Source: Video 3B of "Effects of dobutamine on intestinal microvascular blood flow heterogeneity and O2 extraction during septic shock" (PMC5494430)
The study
The authors induce septic shock in anaesthetised, ventilated female Landrace pigs by cecal ligation and puncture plus fecal contamination of the peritoneum. They then resuscitate with fluids and norepinephrine, plus a fixed low dose of dobutamine (5 µg/kg/min) or saline placebo, and follow small-vessel blood flow and oxygen extraction.

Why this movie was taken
It is an example of intestinal microcirculation in a dobutamine-treated pig 6 h after resuscitation began (T6H). It was filmed with a hand-held sidestream dark-field camera applied directly to the exteriorised jejunum. There is no dye or genetic marker; blood in the vessels looks dark on a grey background. Single panel. The text does not say how 3A and 3B differ; the jejunal villi and the outer (serosa) surface were both filmed, and the branching vessels suggest serosa, but this is unsure. Sequences were acquired for 20 s each; frame interval and scale are not given. Vessels under 20 µm were counted as small.

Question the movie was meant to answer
What is the blood flow like in vessels of different sizes at this time, and how does it vary between vessels?

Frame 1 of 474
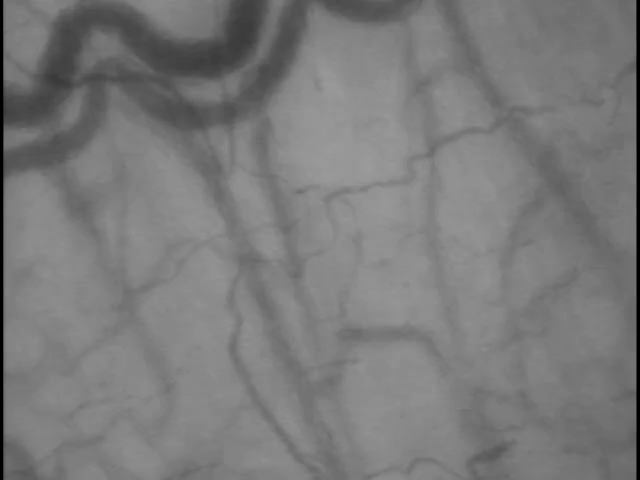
The wall of the jejunum is being fed and drained by a branching microvascular tree, and red cells make it visible because their haemoglobin absorbs the camera's light; plasma and vessel walls stay nearly invisible. Wide, winding vessels run side by side and cross, probably a collecting venule with a companion vessel, though one still cannot separate artery from vein. Straighter branches leave this area in roughly parallel courses, and thin, kinked vessels of near-capillary width bridge between them. No villus outlines appear, which favours the serosal side and its underlying muscle.

Normally, arterioles set how much blood enters each territory, and capillaries deliver oxygen over short distances. In sepsis, capillaries with intermittent or no flow lie close to well-perfused ones (PMC3224481), so oxygen extraction falls even when total flow is adequate; swollen endothelium, stiffened red cells, adherent leukocytes and microthrombi may all contribute. Dobutamine, through beta-adrenergic receptors, raises cardiac output and may dilate small vessels; the movie samples whether flow is even six hours into resuscitation.

At this instant the large vessels hold dense, continuous red-cell columns. Several fine vessels look faint or interrupted, but this opening frame carries little fine detail, so the gaps need not be missing red cells. Filling does not prove flow; movement must show that.

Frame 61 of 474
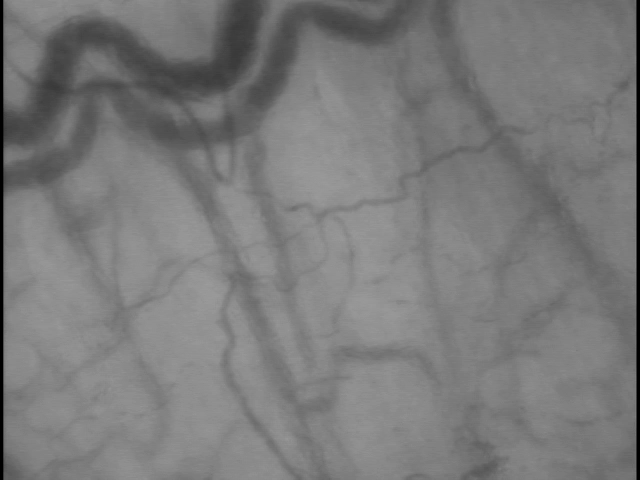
Red cells are already flowing through the finest jejunal vessels, and unevenly. In the kinked cross-vessel, trains of cells and plasma gaps run from its near end, beside the straight branches, toward its far extension, covering roughly two fifths of a wide-vessel width per frame. The oblique vessel left of the straight branches is as fast but flows the other way, away from them. Beside the wide vessels two thin limbs join as a hairpin, and there the cells creep down one limb, round the tip and up the other at about a quarter of that speed. One loop beneath the cross-vessel is just as slow.

Neighbouring small vessels therefore share a territory but not a velocity, as expected where path length, resistance and driving pressure differ. Healthy networks show this too, so it does not by itself indicate sepsis.

The wide vessels keep their calibre and packed columns, which hide individual cells. The wall slides about half a wide-vessel width, carrying the network along. The short gap in the cross-vessel closes within the first frames, as fine detail in the recording improves, so that change is not evidence of refilling.

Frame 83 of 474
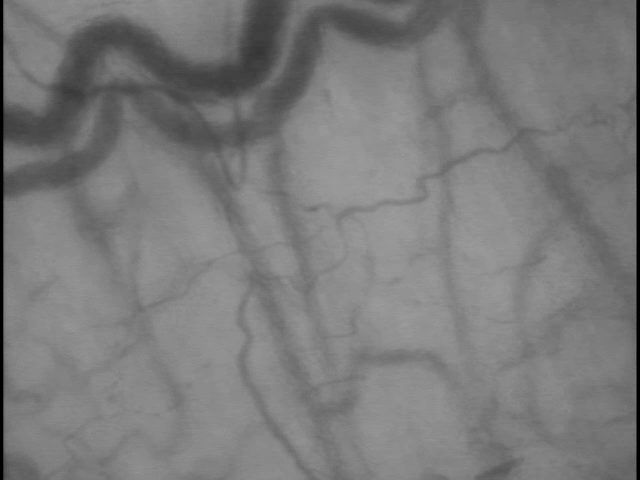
Red cells keep streaming through the fine jejunal vessels while the wall moves beneath the probe. Trains in the cross-vessel and oblique vessel still travel in opposite directions at about half a wide-vessel width per frame, and the hairpin and the slow loop beneath the cross-vessel remain several times slower. Since opposite flows persist, tissue drift cannot be producing them.

The wall drifts back and forth, then slides more steadily in one direction late in the interval. The slide is uneven: the hairpin moves only about half as far as the wide vessels it crosses. They probably lie at different depths, and the hairpin may sit superficially, held back by the probe face. Muscle contraction, breathing or probe pressure could drive the shear.

A pale break returns near the end of the cross-vessel. At this vessel's speed a plasma gap crosses such a stretch within a frame or two, so a brief break means intermittent red-cell supply rather than a stall; a small focal shift could add to it. The wide vessels keep their calibre and packed columns.

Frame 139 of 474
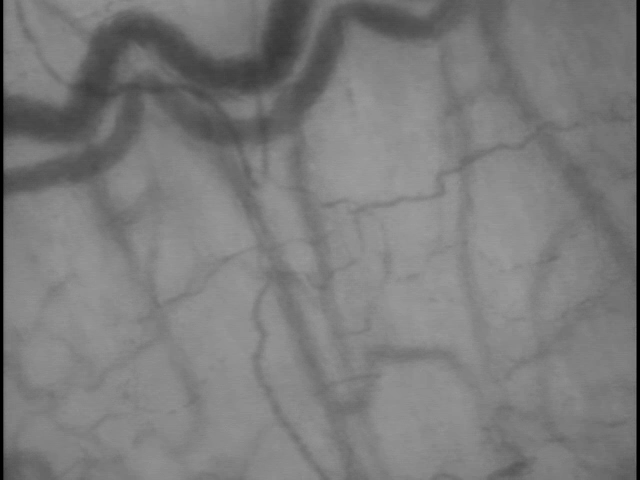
Flow in the fast small vessels slows: red-cell trains in the cross-vessel, the oblique vessel and the curved loop that joins the cross-vessel's bend lose roughly a quarter to a third of the speed they had in the previous interval. Vessels running in different directions slow together, so a shared upstream pressure change is more likely than local events, perhaps a breath transmitted from the ventilator. The hairpin and the slow loop beneath the cross-vessel hardly change.

The hairpin's tip pales and darkens as plasma gaps creep down one limb, round the turn and up the other. Its breaks are thus partly real gaps between trains, and the vessel is not stalled. Both loops beneath the cross-vessel carry cells into its bend, but one does so nearly three times faster than the other.

Coarse streaks in two of the straight branches head toward the wide vessels, as in venules draining into a collecting vein. The wide vessels keep dense columns and steady calibre, with no visible vasomotion. The wall slides mainly at the start, then only wobbles, and the hairpin travels nearly as far as the wide vessels.

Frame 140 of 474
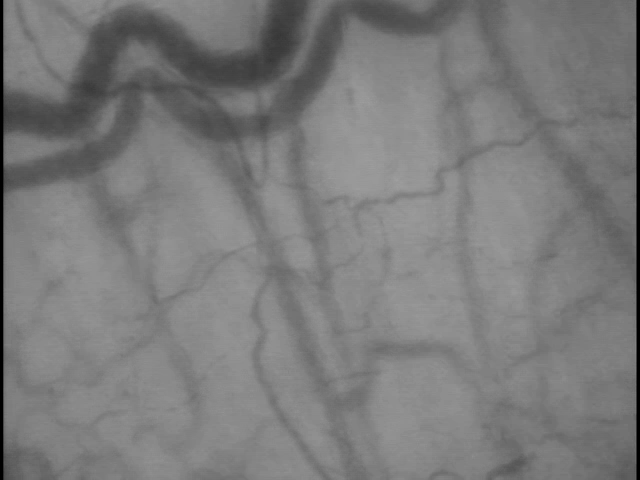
Red cells in the hairpin cannot have travelled far in this single frame. Their trains have been advancing less than a tenth of a wide-vessel width per frame, and the tip is no darker than a frame ago, so its rounder, more continuous look is not evidence of refilling. If the clip plays a full 20 s sequence in real time, a frame lasts roughly 40 ms, too short for a vessel to be recruited by dilation.

The wall jumps slightly, by up to about a tenth of a wide-vessel width, and the hairpin limb beside the straight branch darkens a little. A small tilt or blur change from this jump explains the altered appearance better than blood entering.

The fast cross-vessel differs: its trains have been covering about a third of a wide-vessel width per frame, so a plasma gap there can genuinely move on between consecutive frames. Breaks in such a vessel need not mean stalled flow. The wide vessels keep their calibre and dense columns.

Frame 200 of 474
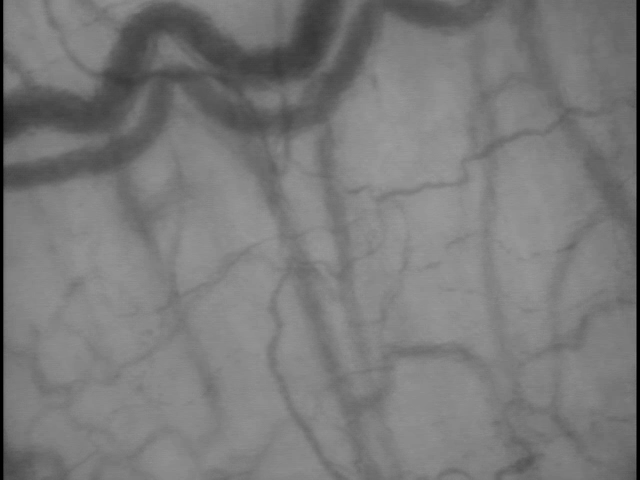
Flow in the fast small vessels recovers. Trains in the cross-vessel and the oblique vessel run about a third faster than in the previous stretch, again in opposite directions, while the hairpin and the slow loop beneath the cross-vessel keep their slow pace. A shared swing in driving pressure would speed the well-connected paths together; poorly driven side loops would feel it less.

The jejunal wall stays almost still, then slides over roughly the second half of the interval and nearly settles. The wide vessels move about a third farther than the hairpin and the straight branches they cross, so the layers shear again, perhaps serosa over muscle. Breathing, gut contraction or probe drag could drive it.

Towards the end, the arcade vessel at the lower right and the mesh-like loops at the lower left become distinct while one hairpin limb pales. Red cells are still passing round the hairpin, so this is more likely a changed focal depth than loss of perfusion. The tissue probably holds more perfused small vessels than any single view shows. The wide vessels keep their calibre and dense columns.

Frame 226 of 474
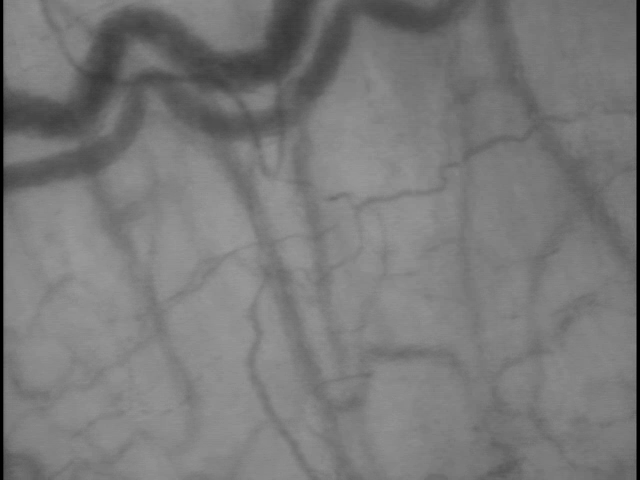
Small-vessel flow slackens again. Red-cell trains in the cross-vessel, the curved loop into its bend and the winding vessel beside the straight branches fall by roughly a quarter to a third, and even the hairpin slows to about a twentieth of a wide-vessel width per frame. Cells are still rounding its turn without a stop. A second slow phase after a fast one suggests a rhythm lasting a few seconds, which would suit mechanical ventilation, although no breathing trace is available.

The hairpin's limbs and tip look more distinct while the arcade vessel at the lower right and the thin segments beneath the cross-vessel blur. This reverses the previous change and fits a shifting focal depth better than one vessel opening as another shuts. Focus therefore changes how dark a vessel looks, while the moving gaps inside it report flow.

The wall keeps sliding in the same direction, with a slower middle phase. The wide vessels travel roughly three times as far as the hairpin, and the straight branches follow them closely, so the hairpin probably lies in a separately moving layer. The wide vessels keep dense columns and steady calibre.

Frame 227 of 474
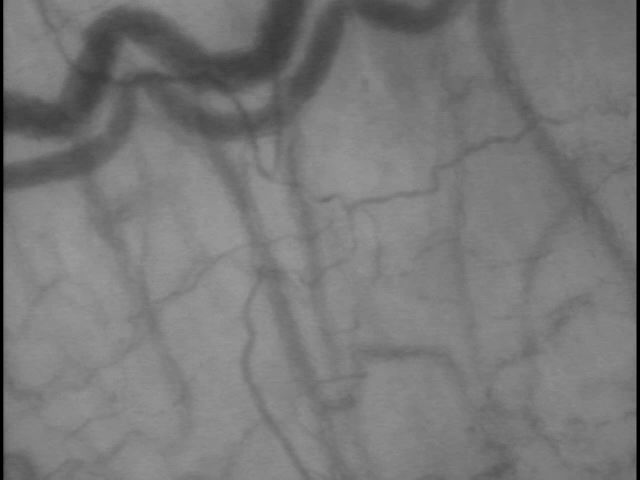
The jejunal wall jerks sideways within a single frame, too fast for the slow shortening of intestinal smooth muscle alone. A probe slip, or a transmitted breath or heartbeat, is more likely. The wide winding vessels shift by roughly a fifth of their width and the hairpin by less than half as much, so the layers continue to slide unevenly.

One hairpin limb now runs straight on into a faint thread that leads toward the near end of the cross-vessel, while its join to the other limb looks weaker. Red cells had been rounding this turn until now, and the hairpin has slid across the tissue that holds the thread, so overlap of two vessels at different depths could create the junction. A true branch point remains possible.

The wide vessels keep their dense columns and calibre. A jump this large rivals the distance red cells travel in a frame, so no change of flow should be read from it.

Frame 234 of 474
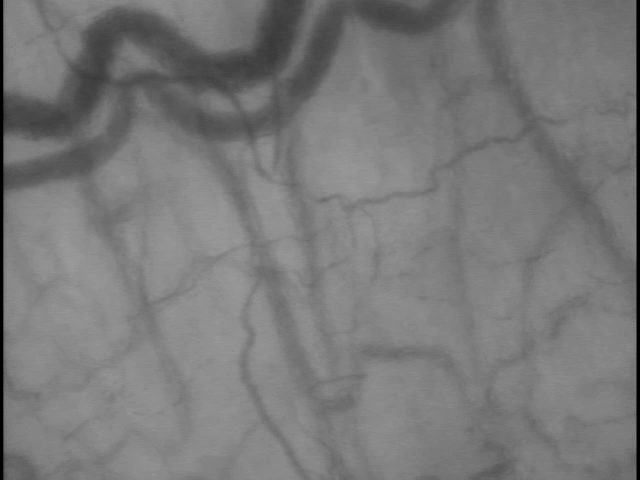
Red cells move through the finest jejunal vessels in an uneven stream. With the wall almost settled after the jerk, plasma gaps and short dense trains creep along the hairpin, round its turn and up the second limb, so that limb and tip fill and thin again in sequence. The short dense segment near the tip is such a train. Each advances only about a tenth of a wide-vessel width per frame.

In the near end of the kinked cross-vessel a dense clump and pale break give way to a more even thread, with the clump returning briefly. Trains leave that end several times faster than they move in the hairpin, so changes from frame to frame are expected. Small depth changes and image noio may add to them.

The faint thread from hairpin toward cross-vessel persists after the jerk, though a short gap leaves their connection unproven. Intermittent supply of this kind also occurs in healthy capillaries and does not by itself mark sepsis. The wide vessels keep their calibre and unbroken columns.

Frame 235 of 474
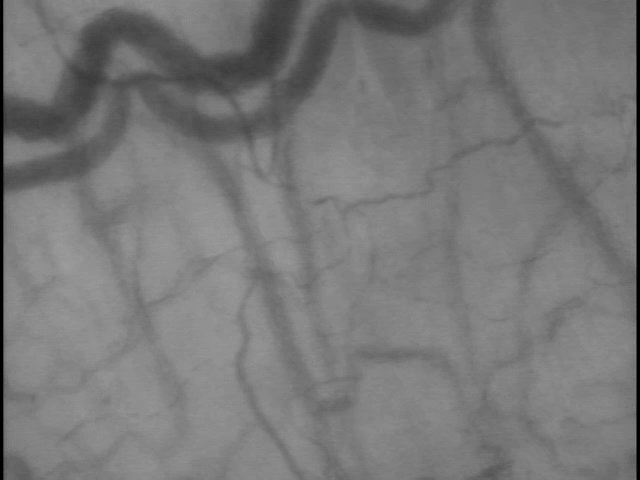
The jejunal wall jerks sideways again within one frame. The wide vessels, straight branches and cross-vessel shift together by about an eighth of a wide-vessel width, but the hairpin moves less than half as far, so it still lags as a separate layer. A probe slip or a transmitted heartbeat or breath is more likely than slow smooth-muscle shortening.

The thin loops beneath the kinked cross-vessel fade in this frame. Much of this is probably motion blur, which weakens thin vessels lying across the direction of slide. That explains less well why the cross-vessel's far extension, beyond the straight branch at the right, loses its middle stretch and leaves a short dense stub. Trains run fast along this vessel, so a passing plasma gap could do this, as could a tilt out of focus; one frame cannot separate them.

The clump at the cross-vessel's near end is dark, and the link to the hairpin remains unproven. The wide vessels keep dense columns and calibre.

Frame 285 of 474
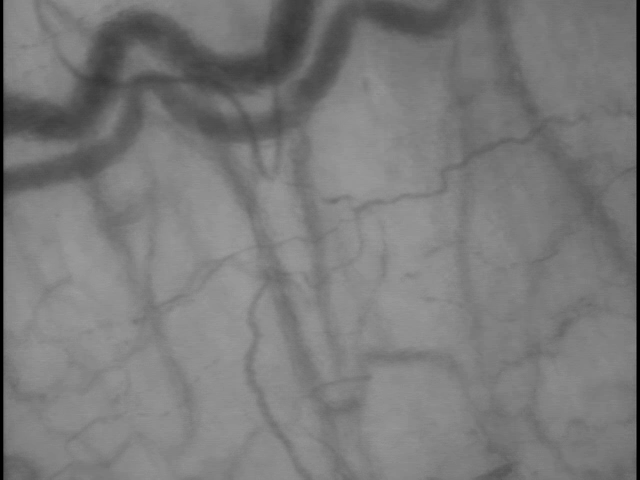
Small-vessel flow speeds up again: trains in the cross-vessel run about half as fast again as in the last slow phase, and those in the hairpin nearly twice as fast. The cross-vessel collects from two loops below its bend, a slow one and one about three times faster that arrives from the straight branches. It therefore mixes blood from a slow and a fast path.

A faint, kinked vessel near the lower right edge behaves differently. Its sparse red cells drift outward, away from the arcade, then seem to hesitate and turn inward late in the interval. A reversal is possible in a connecting capillary fed from both ends, where a small pressure change decides direction. The signal is weak, so I hold this loosely.

The loops beneath the cross-vessel reappear early, as expected after motion blur. Short dense dashes below it stay in place on the tissue; they could be stalled red cells, but tiny segments crossing the focal plane are as likely. The wall drifts slowly and recoils at the end, the hairpin moving least. The wide vessels keep their calibre; coarse streaks suggest flow along one of them toward the cross-vessel's side.

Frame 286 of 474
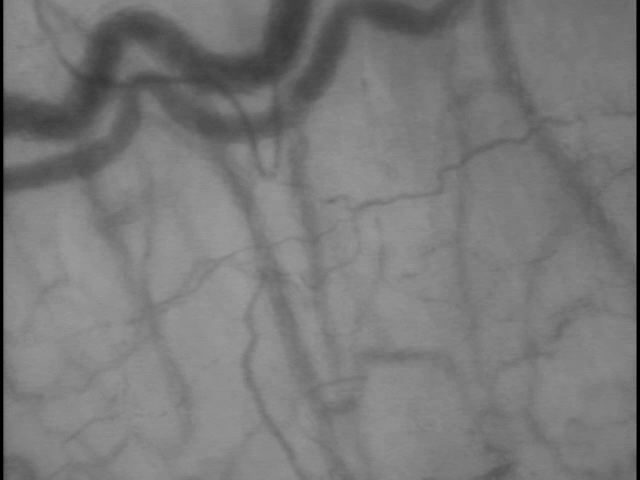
The jejunal wall slips sideways again within a single frame, by less than a tenth of a wide-vessel width, with the hairpin moving about half as far as the wide vessels and straight branches. As with the earlier jerks, a probe slip or a transmitted breath or heartbeat fits this speed better than slow smooth-muscle shortening.

The kinked cross-vessel pales at its short upright step, while the stretches on either side stay dense. The step lies across the slide and its neighbours along it, which points to motion blur rather than plasma gaps. The loop descending from the near end does not pale with it in its upper part, so the effect is small.

The hairpin's turn still holds red cells, with no lasting loss visible. The short dense dashes below the cross-vessel persist, still either stalled cells or small vessel segments in focus. The wide vessels keep their calibre and packed columns, and one frame this jolted adds nothing about flow.

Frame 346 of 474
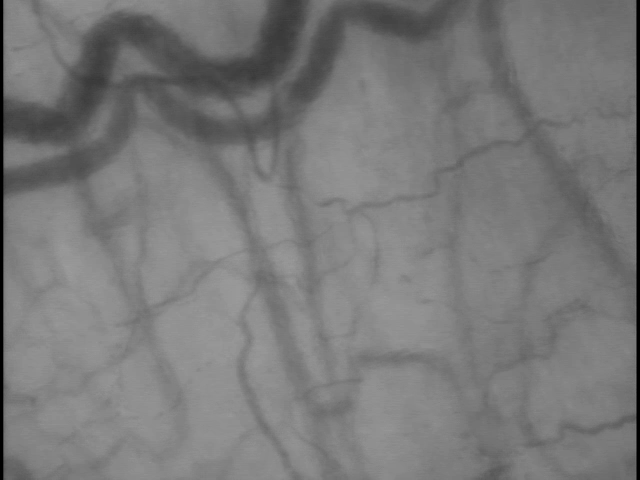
A dense column of red cells advances into a fine, kinked vessel near the lower right of the jejunal wall, replacing the sparse cells that had made it only faintly visible. The column enters from the edge of view about a third of the way through the interval, behind a pale plasma gap, and its sharp front moves inward toward the arcade at a nearly constant speed of about a twelfth of a wide-vessel width per frame. By the end it has filled more than three wide-vessel widths. A focal tilt would darken the vessel along its length at once; a steady front following every kink is blood moving.

This is roughly a fifth of the speed in the cross-vessel, where trains keep running outward throughout, and similar to the hairpin and the slow loop. The advance may mean that pressure at the vessel's outer end now exceeds that at the arcade, or that a packed column formed upstream has been released. One such change cannot be credited to dobutamine.

The wall slides little, with the hairpin lagging. The cross-vessel's upright step remains paler than its neighbours, and the wide vessels keep their calibre.

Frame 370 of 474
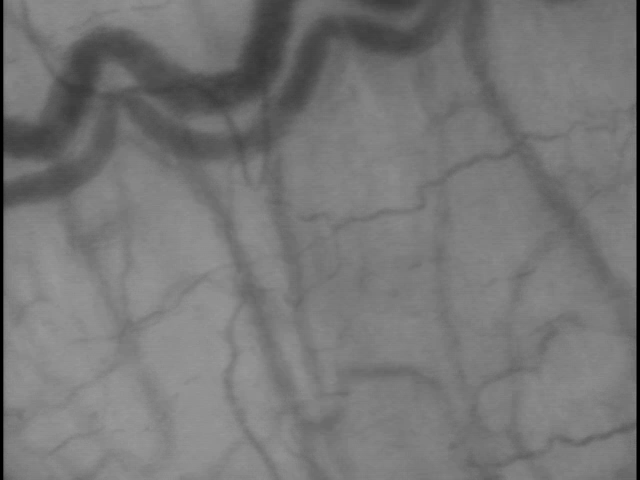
The dense red-cell column near the lower right continues inward at its earlier pace until it has filled about four wide-vessel widths, then runs on toward the arcade and stays. The vessel has been refilled along its length by advancing blood, not merely brought into focus.

Elsewhere, small-vessel flow is brisk: trains in the cross-vessel and the winding vessel beside the straight branches run slightly faster than in the previous interval, while the slow loop beneath the cross-vessel is unchanged. The gap between fast and slow neighbours therefore widens a little.

Near the centre of the view, the loop below the cross-vessel, the hairpin's tip and, only in the last frame, the thin hoop between the straight branches become fainter. The wall is sliding quickly by then, so motion blur contributes, and a tilt in focus may add to it because the cross-vessel's far extension stays clear. Cells continue to move round the hairpin, so this is not a shutdown. The hairpin again travels less than the wide vessels, whose calibre and dense columns persist.

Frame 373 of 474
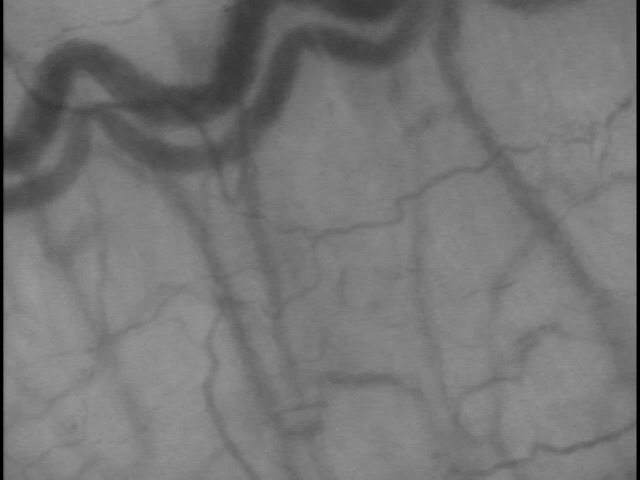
The jejunal wall slides by about three quarters of a wide vessel's width in three frames, the hairpin and straight branches lagging only modestly, so shear is mild. Its path turns from oblique to almost straight sideways as it goes.

The thin hoop between the straight branches, which lies nearly along the final direction of slide, regains its earlier darkness. The loops beneath the kinked cross-vessel and the hairpin's tip recover only partly and remain fainter than before the slide began. Motion blur that depends on direction explains the hoop; the lasting faintness of the other vessels suggests that they now lie slightly out of focus. Several vessels refilling together in so short a time is unlikely, since red-cell trains in the slow loop and the hairpin have been advancing only about a tenth of a wide-vessel width per frame.

The fine vessel at the lower right keeps its dense column, as expected for one genuinely refilled. The wide vessels keep their calibre and packed columns, and motion this fast hides any change in flow.

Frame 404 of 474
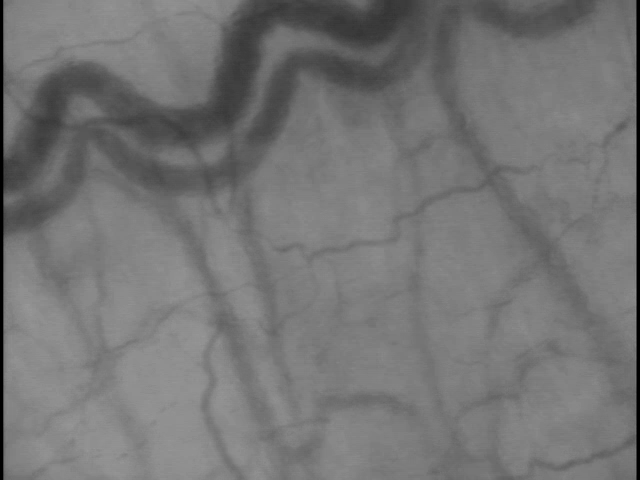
Red cells continue to run through the small jejunal vessels, and a further path shows its flow. Beyond the straight branch at the right, a fine twig appears as a row of dense dots that stream away from that branch to join the cross-vessel's far end, at about a sixth of a wide-vessel width per frame. Cells separated by plasma produce this pattern. The cross-vessel delivers faster trains to the same place, so two streams of unequal speed converge there.

The hairpin still carries cells round its turn, and the slow loop beneath the cross-vessel still feeds its bend, although both look fainter than before the wall's large slide. The thread linking the oblique vessel across the straight branches is likewise faint. Since flow persists, focus is the likelier cause.

The wall slides quickly at first, pauses, then resumes. The hairpin covers nearly the same distance as the wide vessels but in a slightly different direction, so shear is modest. The dense column at the lower right persists, and the wide vessels keep their calibre.

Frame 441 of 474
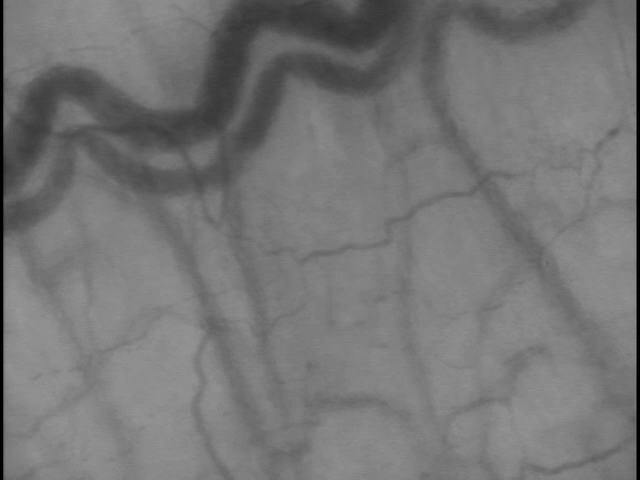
The thin twig beyond the right-hand straight branch now holds a nearly unbroken red-cell column where dots had been, and trains in it keep moving away from that branch at their earlier pace. It can be followed along a curve from the branch to the cross-vessel's far end. This suggests a continuous capillary route, although the twig might only pass over the branch at another depth. More closely spaced red cells, better focus or both could have closed its gaps.

Flow elsewhere stays uneven. The cross-vessel remains fastest, the hairpin and the loop beneath the cross-vessel about four times slower, and the column at the lower right nearly still to the eye. These differences lie between vessels of similar fine calibre, so vessel width alone does not set their speed.

The hairpin's tip becomes easier to see while the upper part of the loop below the cross-vessel pales, a patchy change that still fits shifting depth. The jejunal wall slides slightly early and again late, with the hairpin and wide vessels covering similar distances. The wide vessels keep their calibre and dense columns.

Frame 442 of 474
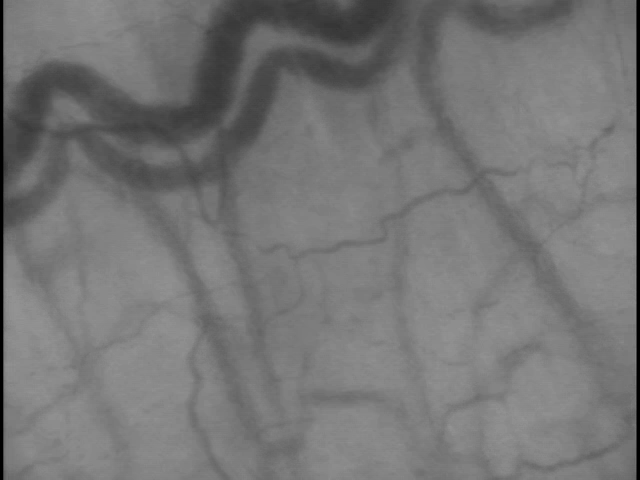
The jejunal wall jerks sideways within one frame. The wide vessels move by up to about a fifth of their width and the hairpin roughly half as far, so the layers slide unevenly again. As before, this is too fast for slow smooth-muscle shortening and says nothing about blood flow.

One hairpin limb darkens, while the loop beneath the cross-vessel and the oblique vessel's thread across the straight branches stay as faint as they were. The break near the cross-vessel's near end changes no more than passing trains have altered it before. No vessel therefore clearly gains or loses perfusion in this frame.

The most visible of the short dense dashes below the cross-vessel fades by half. It had stayed in place on the tissue until now, so stalled red cells were possible, but such cells would not be expected to vanish within a frame. A small segment leaving the focal plane now looks likelier. The wide vessels keep their calibre and packed columns.

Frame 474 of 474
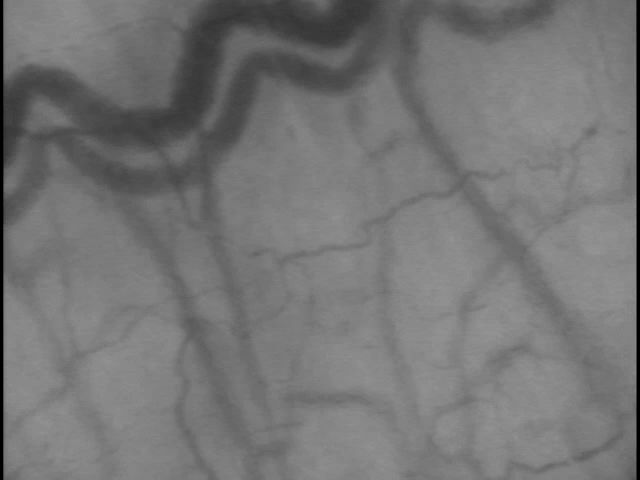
Red cells are still flowing through the small jejunal vessels as the clip ends, with no lasting loss of filling in any vessel class. Trains in the cross-vessel and the winding vessel beside the straight branches run about a quarter to a half faster than at the start, in their original directions. The hairpin is a little quicker but still about four times slower than the cross-vessel. At the lower right, a new pale gap enters the dense column and creeps inward, so that vessel continues to fill slowly from its outer end and has not stalled.

The wall wobbles for most of the interval, then slides in the last frames by rather more than half a wide vessel's width, with mild shear. During the quiet phase the hairpin keeps a closed, rounded turn. As the wall slides, its tip and the loop below the cross-vessel pale, which motion blur explains better than several vessels emptying together. The side branch descending from the right-hand straight branch becomes easier to trace.

The wide vessels keep their packed columns and calibre within about a tenth, without visible vasomotion. No dobutamine effect can be judged.

